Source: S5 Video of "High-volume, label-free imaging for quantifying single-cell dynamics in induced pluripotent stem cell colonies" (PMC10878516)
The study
The authors build a neural-network pipeline that segments nuclei, detects mitoses and tracks single human induced pluripotent stem cells (iPSCs) in phase contrast time-lapse images. Training data come from iPSCs (WTC-11 background) carrying mEGFP-tagged histone H2B, whose nuclei are imaged with fluorescence excitation light.

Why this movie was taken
To compare colonies receiving different amounts of fluorescence excitation. Five phase contrast panels (greyscale, 10X objective; no fluorescence is displayed) are labelled, left to right, 0X, 1X, 1.4X, 2.1X and 3.6X; the caption gives the order as right to left, but the printed labels run left to right. 0X received transmitted light only; the others also received excitation light for 1 s every 2 min, with 1X (56 mJ/cm2) being the level used to acquire training data. The cells are presumably the H2B reporter line, though the caption does not say so. The clock (h:min) runs from 03:00 to 17:58, 2 min per frame. A scale bar is drawn; its length is not stated.

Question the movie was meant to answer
How do iPSC colonies look and behave over time at different excitation light doses?

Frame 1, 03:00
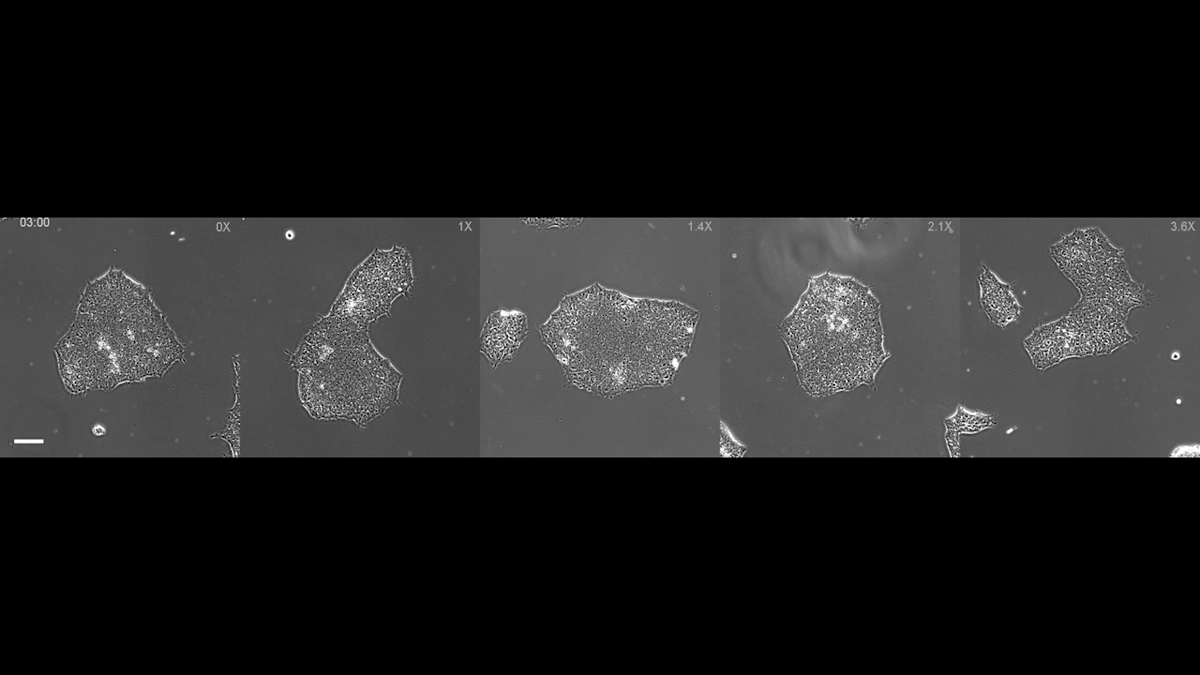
Human iPSCs grow as epithelial-like sheets, in which E-cadherin junctions couple neighbours and integrins anchor cells to the coated substrate. In colonies like these, actomyosin bundles typically run along the free edge and pull the rim taut between adhesions. The cells have large nuclei, little cytoplasm and short cycles, usually under a day, so a healthy colony should expand through division and spreading while its interior becomes denser.

The experiment tests how much excitation light this system tolerates. Absorbed light can generate reactive oxygen species and damage DNA, and pluripotent cells are known to be primed for p53-driven arrest or apoptosis. The 0X colony shows growth without that load.

At 03:00 all five colonies are cohesive and attached, with no dose-related damage evident, although the clock leaves open whether light pulses have already begun. Cells pack tightly throughout, and the 3.6X margin forms smooth arcs between pointed corners bearing fine protrusions, consistent with edge tension held at discrete adhesions. The phase-bright patches, present even at 0X, are probably thicker, piled-up or rounded cells, some perhaps mitotic or dying. The bent 1X and 3.6X colonies may have arisen by merging, so differences in starting shape and size should not be read as light effects.

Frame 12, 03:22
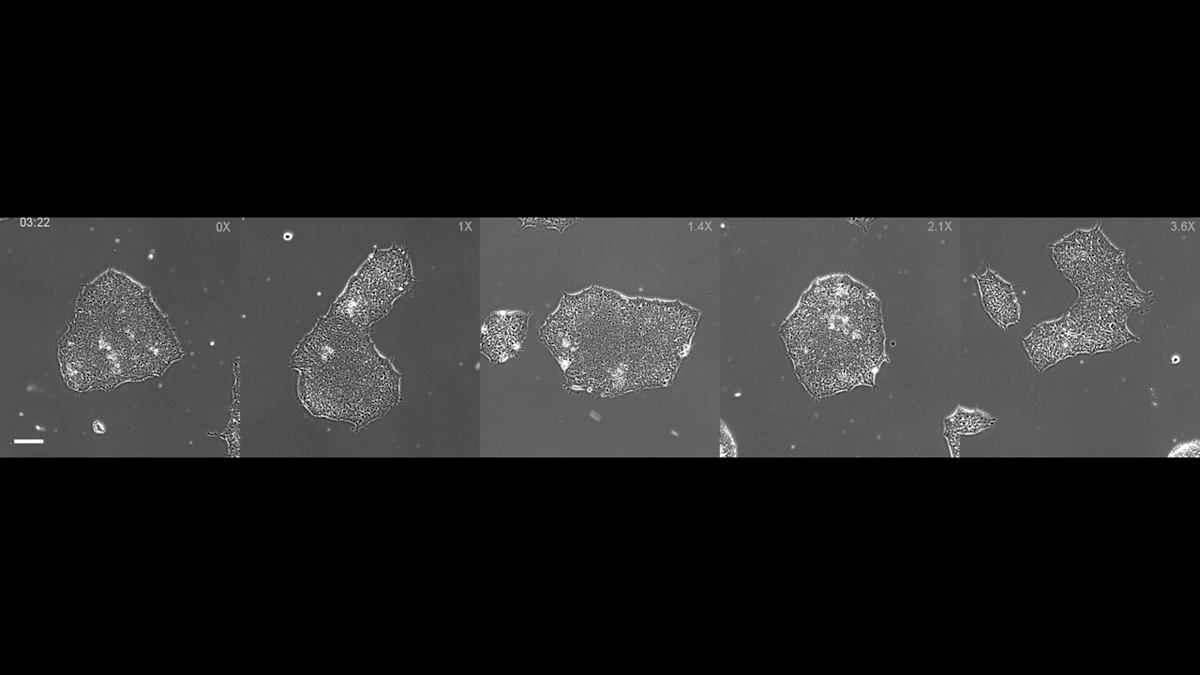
The colonies keep their cohesion and footprint while their rim cells rebuild their contacts with the substrate, which happens much faster than growth by division. At 2.1X, the upper margin starts as shallow arcs between spiky anchor points. One rim cell extends a fine process by about 03:10 and has lost it by 03:18. By 03:22 most spikes there are gone and the rim is smoother and more convex, without clear inward retreat. Probably actin-driven protrusion filled the arcs as some attachments released. The large cornerstone adhesions at the rim of pluripotent colonies are unusually stable (PMC6802214), so spikes that come and go within minutes are more likely filopodia, retraction fibres or minor adhesions.

One rim cell at the lower right of 2.1X rounds up from about 03:06. At 1.4X, phase-bright cells appear along the lower margin and in the small neighbouring colony. They could be rounding for mitosis, detaching or dying, which phase contrast at this scale cannot separate.

The rims at 0X and 1X are redrawn about as much as those at 1.4X and 2.1X, and 3.6X somewhat more, so edge remodelling is ordinary behaviour for these colonies and not a clear response to dose. No interior collapse is visible.

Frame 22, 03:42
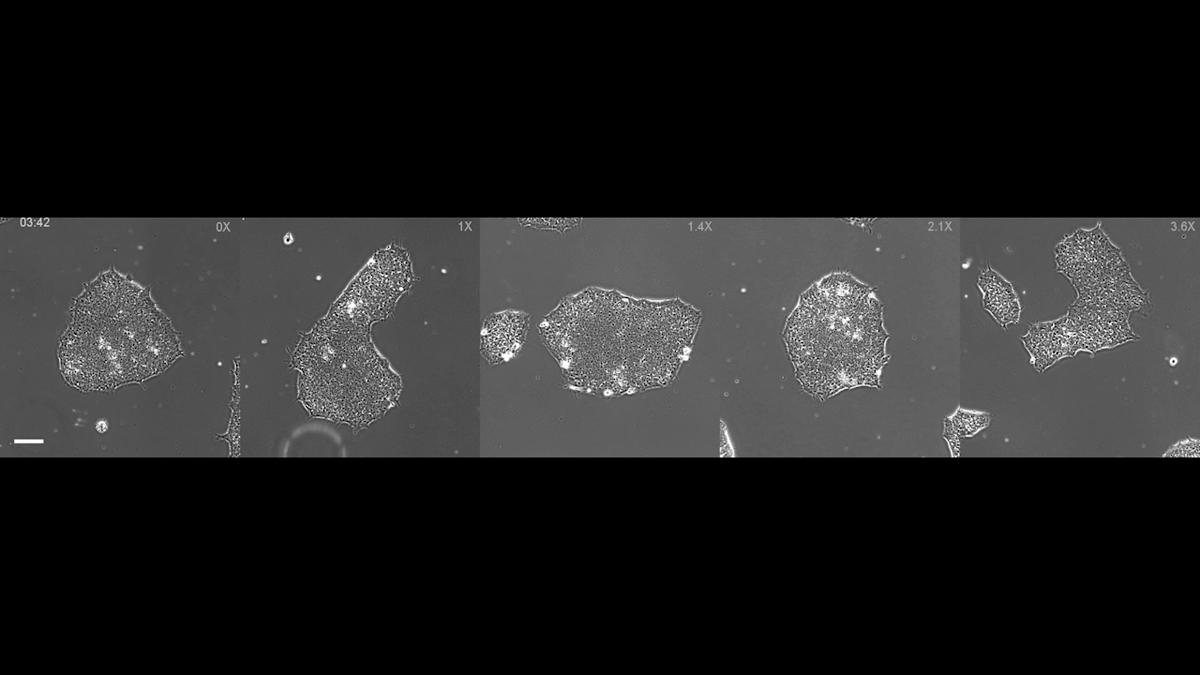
Rim cells keep exchanging adhesions while the sheets hold together. The right flank of the 2.1X colony, fairly even at 03:22, breaks into concave arcs between small spikes from about 03:28 and holds that form through 03:42. At its lower right corner, fine processes extend and then shorten as neighbouring shallow arcs become one longer curve. Probably new adhesions pin some points while actomyosin pulls the edge between them inward and other anchors release. The smoothing seen earlier was therefore not a lasting loss of edge tension.

The phase-bright rim cell at 2.1X, rounded since about 03:06, stays compact and attached throughout, with no visible division. Mitosis in human cells can take up to about an hour, so 36 minutes does not rule it out; a dying or poorly spread cell would also fit.

At 1.4X, bright bodies along the lower rim become rounder and more distinct, suggesting that several edge cells are losing spread contact, perhaps before extrusion or death. At 3.6X only one rim cell, near the lower left corner, turns round and bright, quite abruptly at about 03:38. Light dose alone therefore does not explain the cluster at 1.4X. Net growth is not evident yet.

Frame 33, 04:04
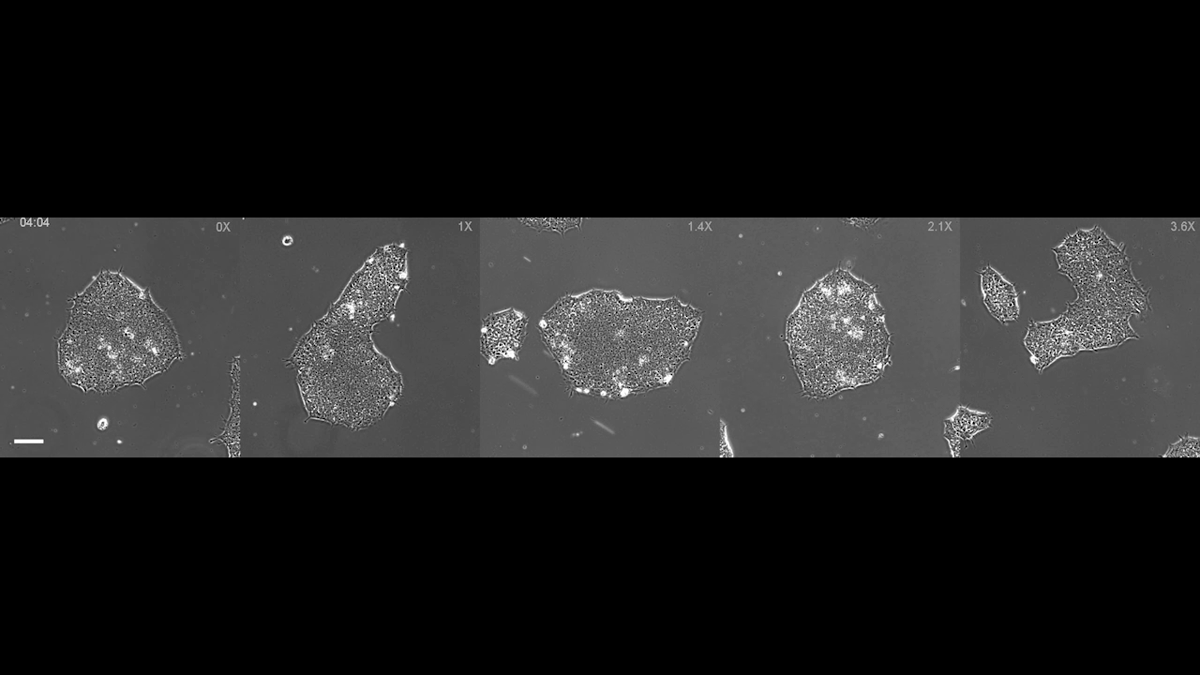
The unexposed colony now shows the baseline: its rim cells also swap adhesions without any excitation light. The ragged left flank at 0X is smoother by 04:04, with longer, shallower arcs between fewer anchor points, probably because some minor adhesions released and edge tension straightened the margin between those that held. The bright interior clusters at 0X barely move over 22 minutes, which argues against brief mitotic rounding for most of them and favours piled-up cells or retained dying cells.

Rounding at the edge becomes more widespread. Several compact phase-bright cells now line the narrow arm at 1X. At 1.4X the lower rim keeps its row, while the bright bodies on the right flank hold on until 03:58 and are displaced or lost at about 04:00, leaving one small remnant; going that suddenly, they were probably loosely held and shed. At 3.6X, the bright cell that rounded at the lower left corner becomes more prominent, and the interior stays even. This still does not rank by dose: 1.4X has the most. The colonies stay cohesive, with no clear net growth.

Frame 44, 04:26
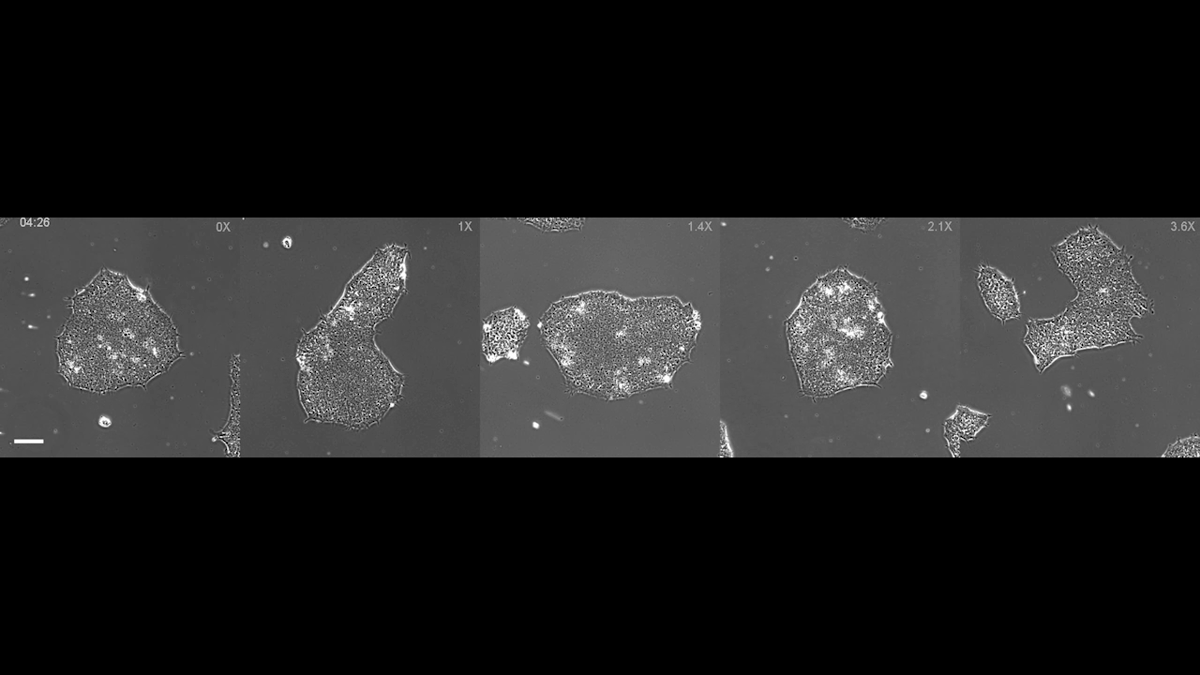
The 1.4X colony sheds most of the rounded bodies along its lower rim. The row is still there at 04:14 and gone at 04:16, just as a fast-moving bright body streaks across that spot, too fast and too synchronous for respreading or for several divisions. The margin behind it stays continuous and taut, with its fine corner fibres still anchored. These bodies were therefore probably extruded or dying cells, or settled debris, held weakly at the edge and swept off together by moving medium. Drifting bright bodies nearby fit that, though none can be traced to the row. This weakens my reading that they were spread rim cells losing contact. The bright cell at that colony's left tip remains but shrinks gradually.

The 1X arm loses the bodies at its tip and on its left flank, while those on the opposite flank gather into a brighter row, and the bright body at the 3.6X corner becomes less prominent. Even at 0X, part of the upper right rim thickens and brightens from about 04:04, so neither rounding nor clearance ranks by dose. At the 1X waist, a spiky corner becomes blunt and bright between about 04:12 and 04:22, probably an adhesion releasing and its cells recoiling under tension. Interior clusters largely persist, and net growth is still not evident.

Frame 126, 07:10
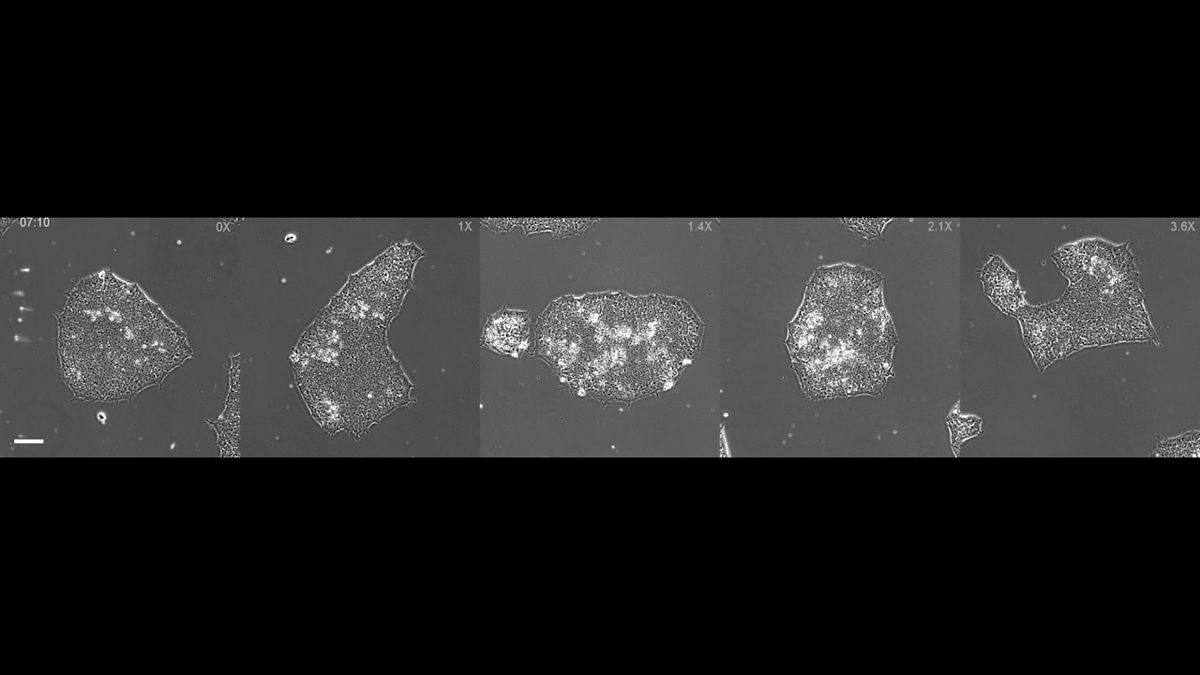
The sheets now thicken and pile up in places while their footprints grow only slightly, by roughly 11–16% in all five. At 1.4X, the few bright interior spots of 04:26 are broad patches by 05:44, then persist and partly coalesce, rising from about 9% to 27% of the colony. That is too long for mitotic rounding; crowded cells are probably stacking into domes because division outpaces spreading, though retained dying cells could contribute. The patches also enlarge at 2.1X, from about 20% to 27%, and modestly in the upper lobe of 3.6X. At 1X they appear in the lower lobe without taking up a larger share overall, and at 0X they rearrange without expanding. Since 3.6X has far fewer than 1.4X or 2.1X, there is still no simple dose ranking.

At 3.6X, fine processes already link the small neighbouring colony to the main sheet by 05:08. Their bodies touch at about 06:00, and the contact widens by 07:10, presumably as cadherin junctions form. This supports merging as a source of bent colonies, and shows that rim cells at the highest dose remain motile and adhesive.

A body on the upper right rim at 1.4X rounds up at about 06:02, lasts to 06:44 and is gone in the next frame with no daughters resolved, so shedding is likelier than division.

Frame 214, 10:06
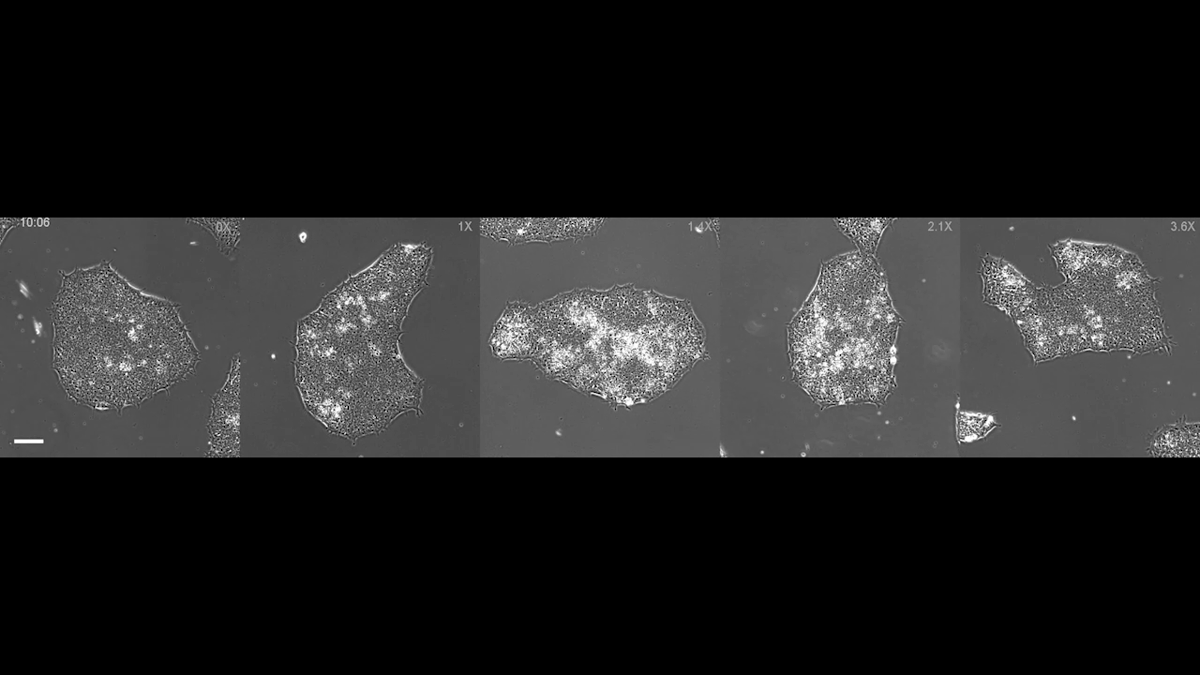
Neighbouring colonies now join, while crowded cells pile into broader, lasting ridges in some colonies and spread out in others. At 1.4X, the small satellite has joined the main sheet by 08:40 and the neck then widens, presumably as cadherin junctions spread across the contact. At 2.1X, the pointed tip of the colony above reaches down; fine processes touch by about 09:20, and a narrow bridge of tissue stands by 10:06, leaving a long, taut left flank.

Separate domes at 1.4X link into a branched ridge by 08:40 that holds its layout until 10:06, favouring stacking over mitosis. Bright patches rise to over a third of the 1.4X and 2.1X colonies and from about 11% to 17% at 3.6X. They hold near 11–12% at 1X and fall from about 7% to 4% at 0X, whose footprint grows 22%, the most of any. The unexposed cells are therefore flattening out as they grow. The difference now lies between 0X and 1X and the higher doses, without ranking among those; single colonies with different sizes and mergers cannot settle it.

One upper-rim cell at 1.4X is rounded from about 08:50, shrinks by 09:34 and leaves a bright streak inward, with no resolved daughters. New rounded bodies gather at the rims of 1.4X and 2.1X.

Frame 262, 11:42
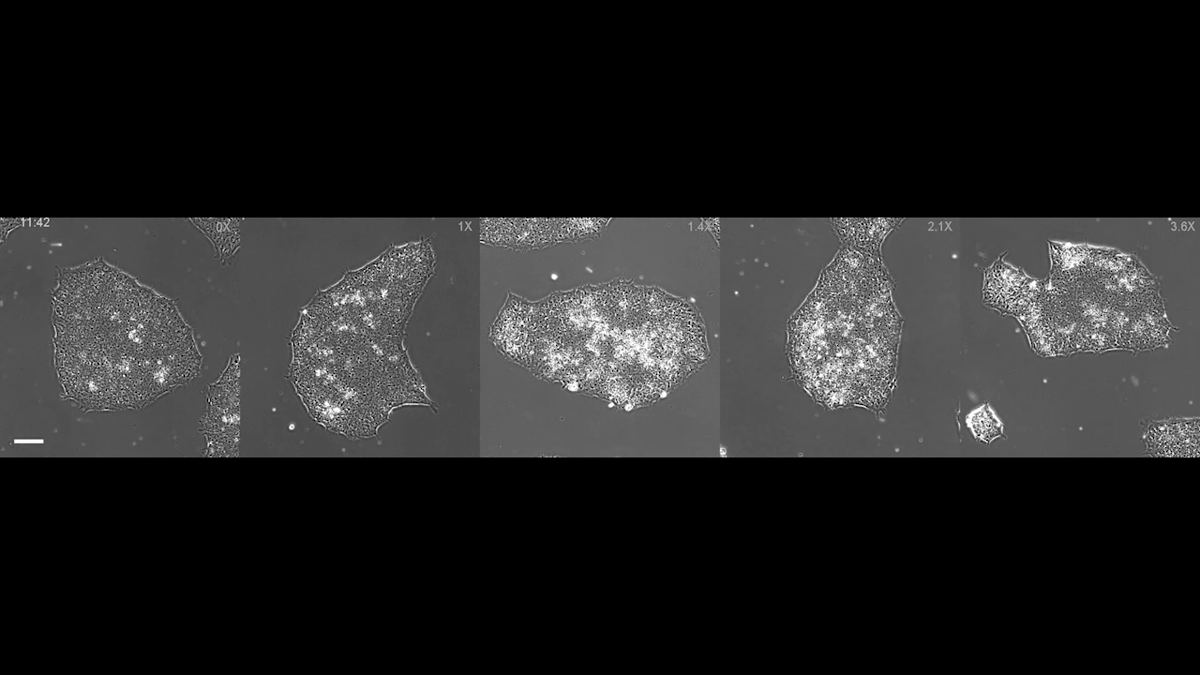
Colony fusion advances as the sheets remodel fresh contacts into continuous tissue. At 2.1X, the pinched bridge to the colony above broadens into a wide neck by 11:42. At 1.4X, the indentation beside the former satellite fills until both share one nearly smooth outline. Probably cadherin junctions extend along the contact while edge tension and cell advance round off the corners. At 3.6X, the cleft between the two upper lobes narrows, and the small separate colony below moves fully into view as a compact polygon pulled between pointed anchors, so cells there remain motile and contractile.

The main 3.6X sheet has nearly stopped spreading: its footprint gains about 1%, against 7–8% at 0X, 1X and 1.4X, while its bright patches rise from about 17% to 27%. Cells there are probably being packed upward because the rim no longer advances.

The rounded bodies on the right rim at 2.1X, three at 10:14, are all gone by 10:26, leaving a continuous edge. No daughters are resolved, so shedding is likelier than division, though respreading is possible. New rounded bodies line the lower rim at 1.4X.

The broad domes at 1.4X and 2.1X persist with local rearrangement, supporting stacking. Patches stay sparse at 0X and thin slightly at 1X, so the contrast is between the two lowest doses and the rest.

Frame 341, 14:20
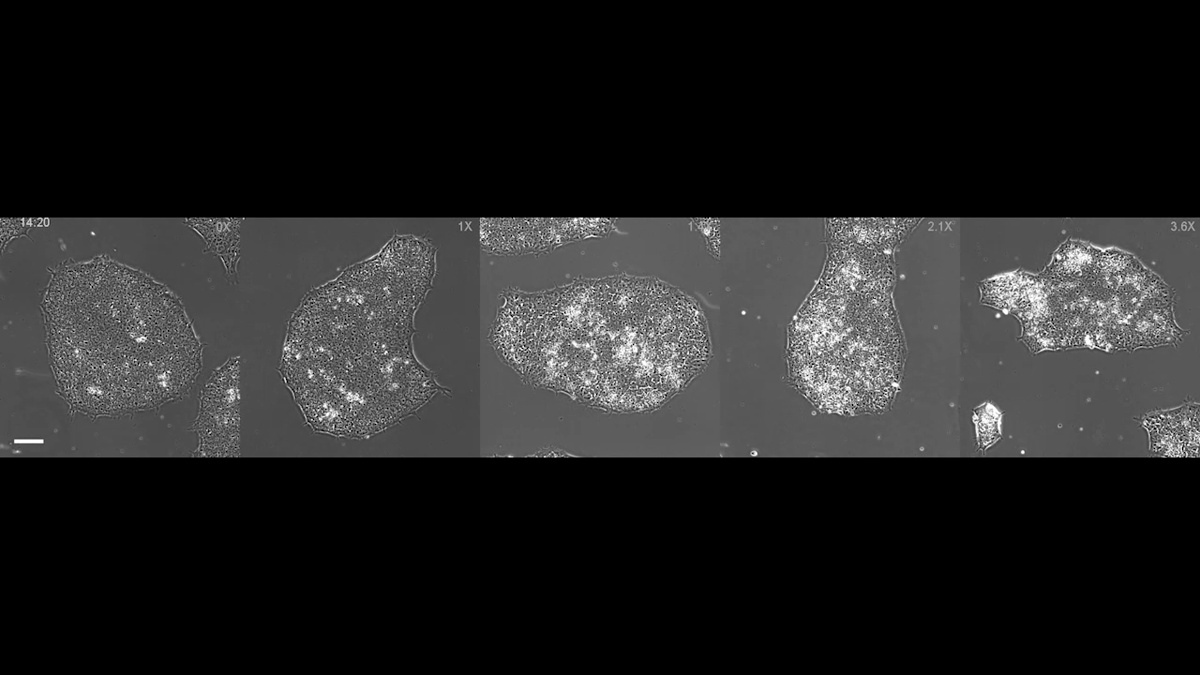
The sheets now diverge: 0X, 1X and 1.4X each spread by about 15%, 2.1X by about 7%, and the main 3.6X sheet hardly at all. The 0X flanks round outward and the 1X arm and outer flank broaden as bright patches become smaller or sparser, probably because division and rim advance give crowded cells room to flatten. The 1.4X ridge thins and has broken into separate patches by about 13:00, falling from about 34% to 23% of the colony as the sheet widens. Its domes last hours but can disperse.

At 3.6X, the upper cleft closes to a shallow dip. Bright patches spread inside the sheet to about 37%, matching 2.1X, and compact bodies dot its lower rim. Its separate small colony elongates between its anchors without losing area, so its cells are still spread. Light stress is plausible for the stalled rim, but merging and colony size remain alternatives.

At 2.1X, the neck widens further. One left-flank rim cell rounds up at about 12:20 and stays bright through 14:20, too long for ordinary mitotic rounding. A bottom-rim body holds until 14:12, sits further inside the colony at 14:16 and is gone by 14:20, probably shed and drifting, with no daughters resolved.

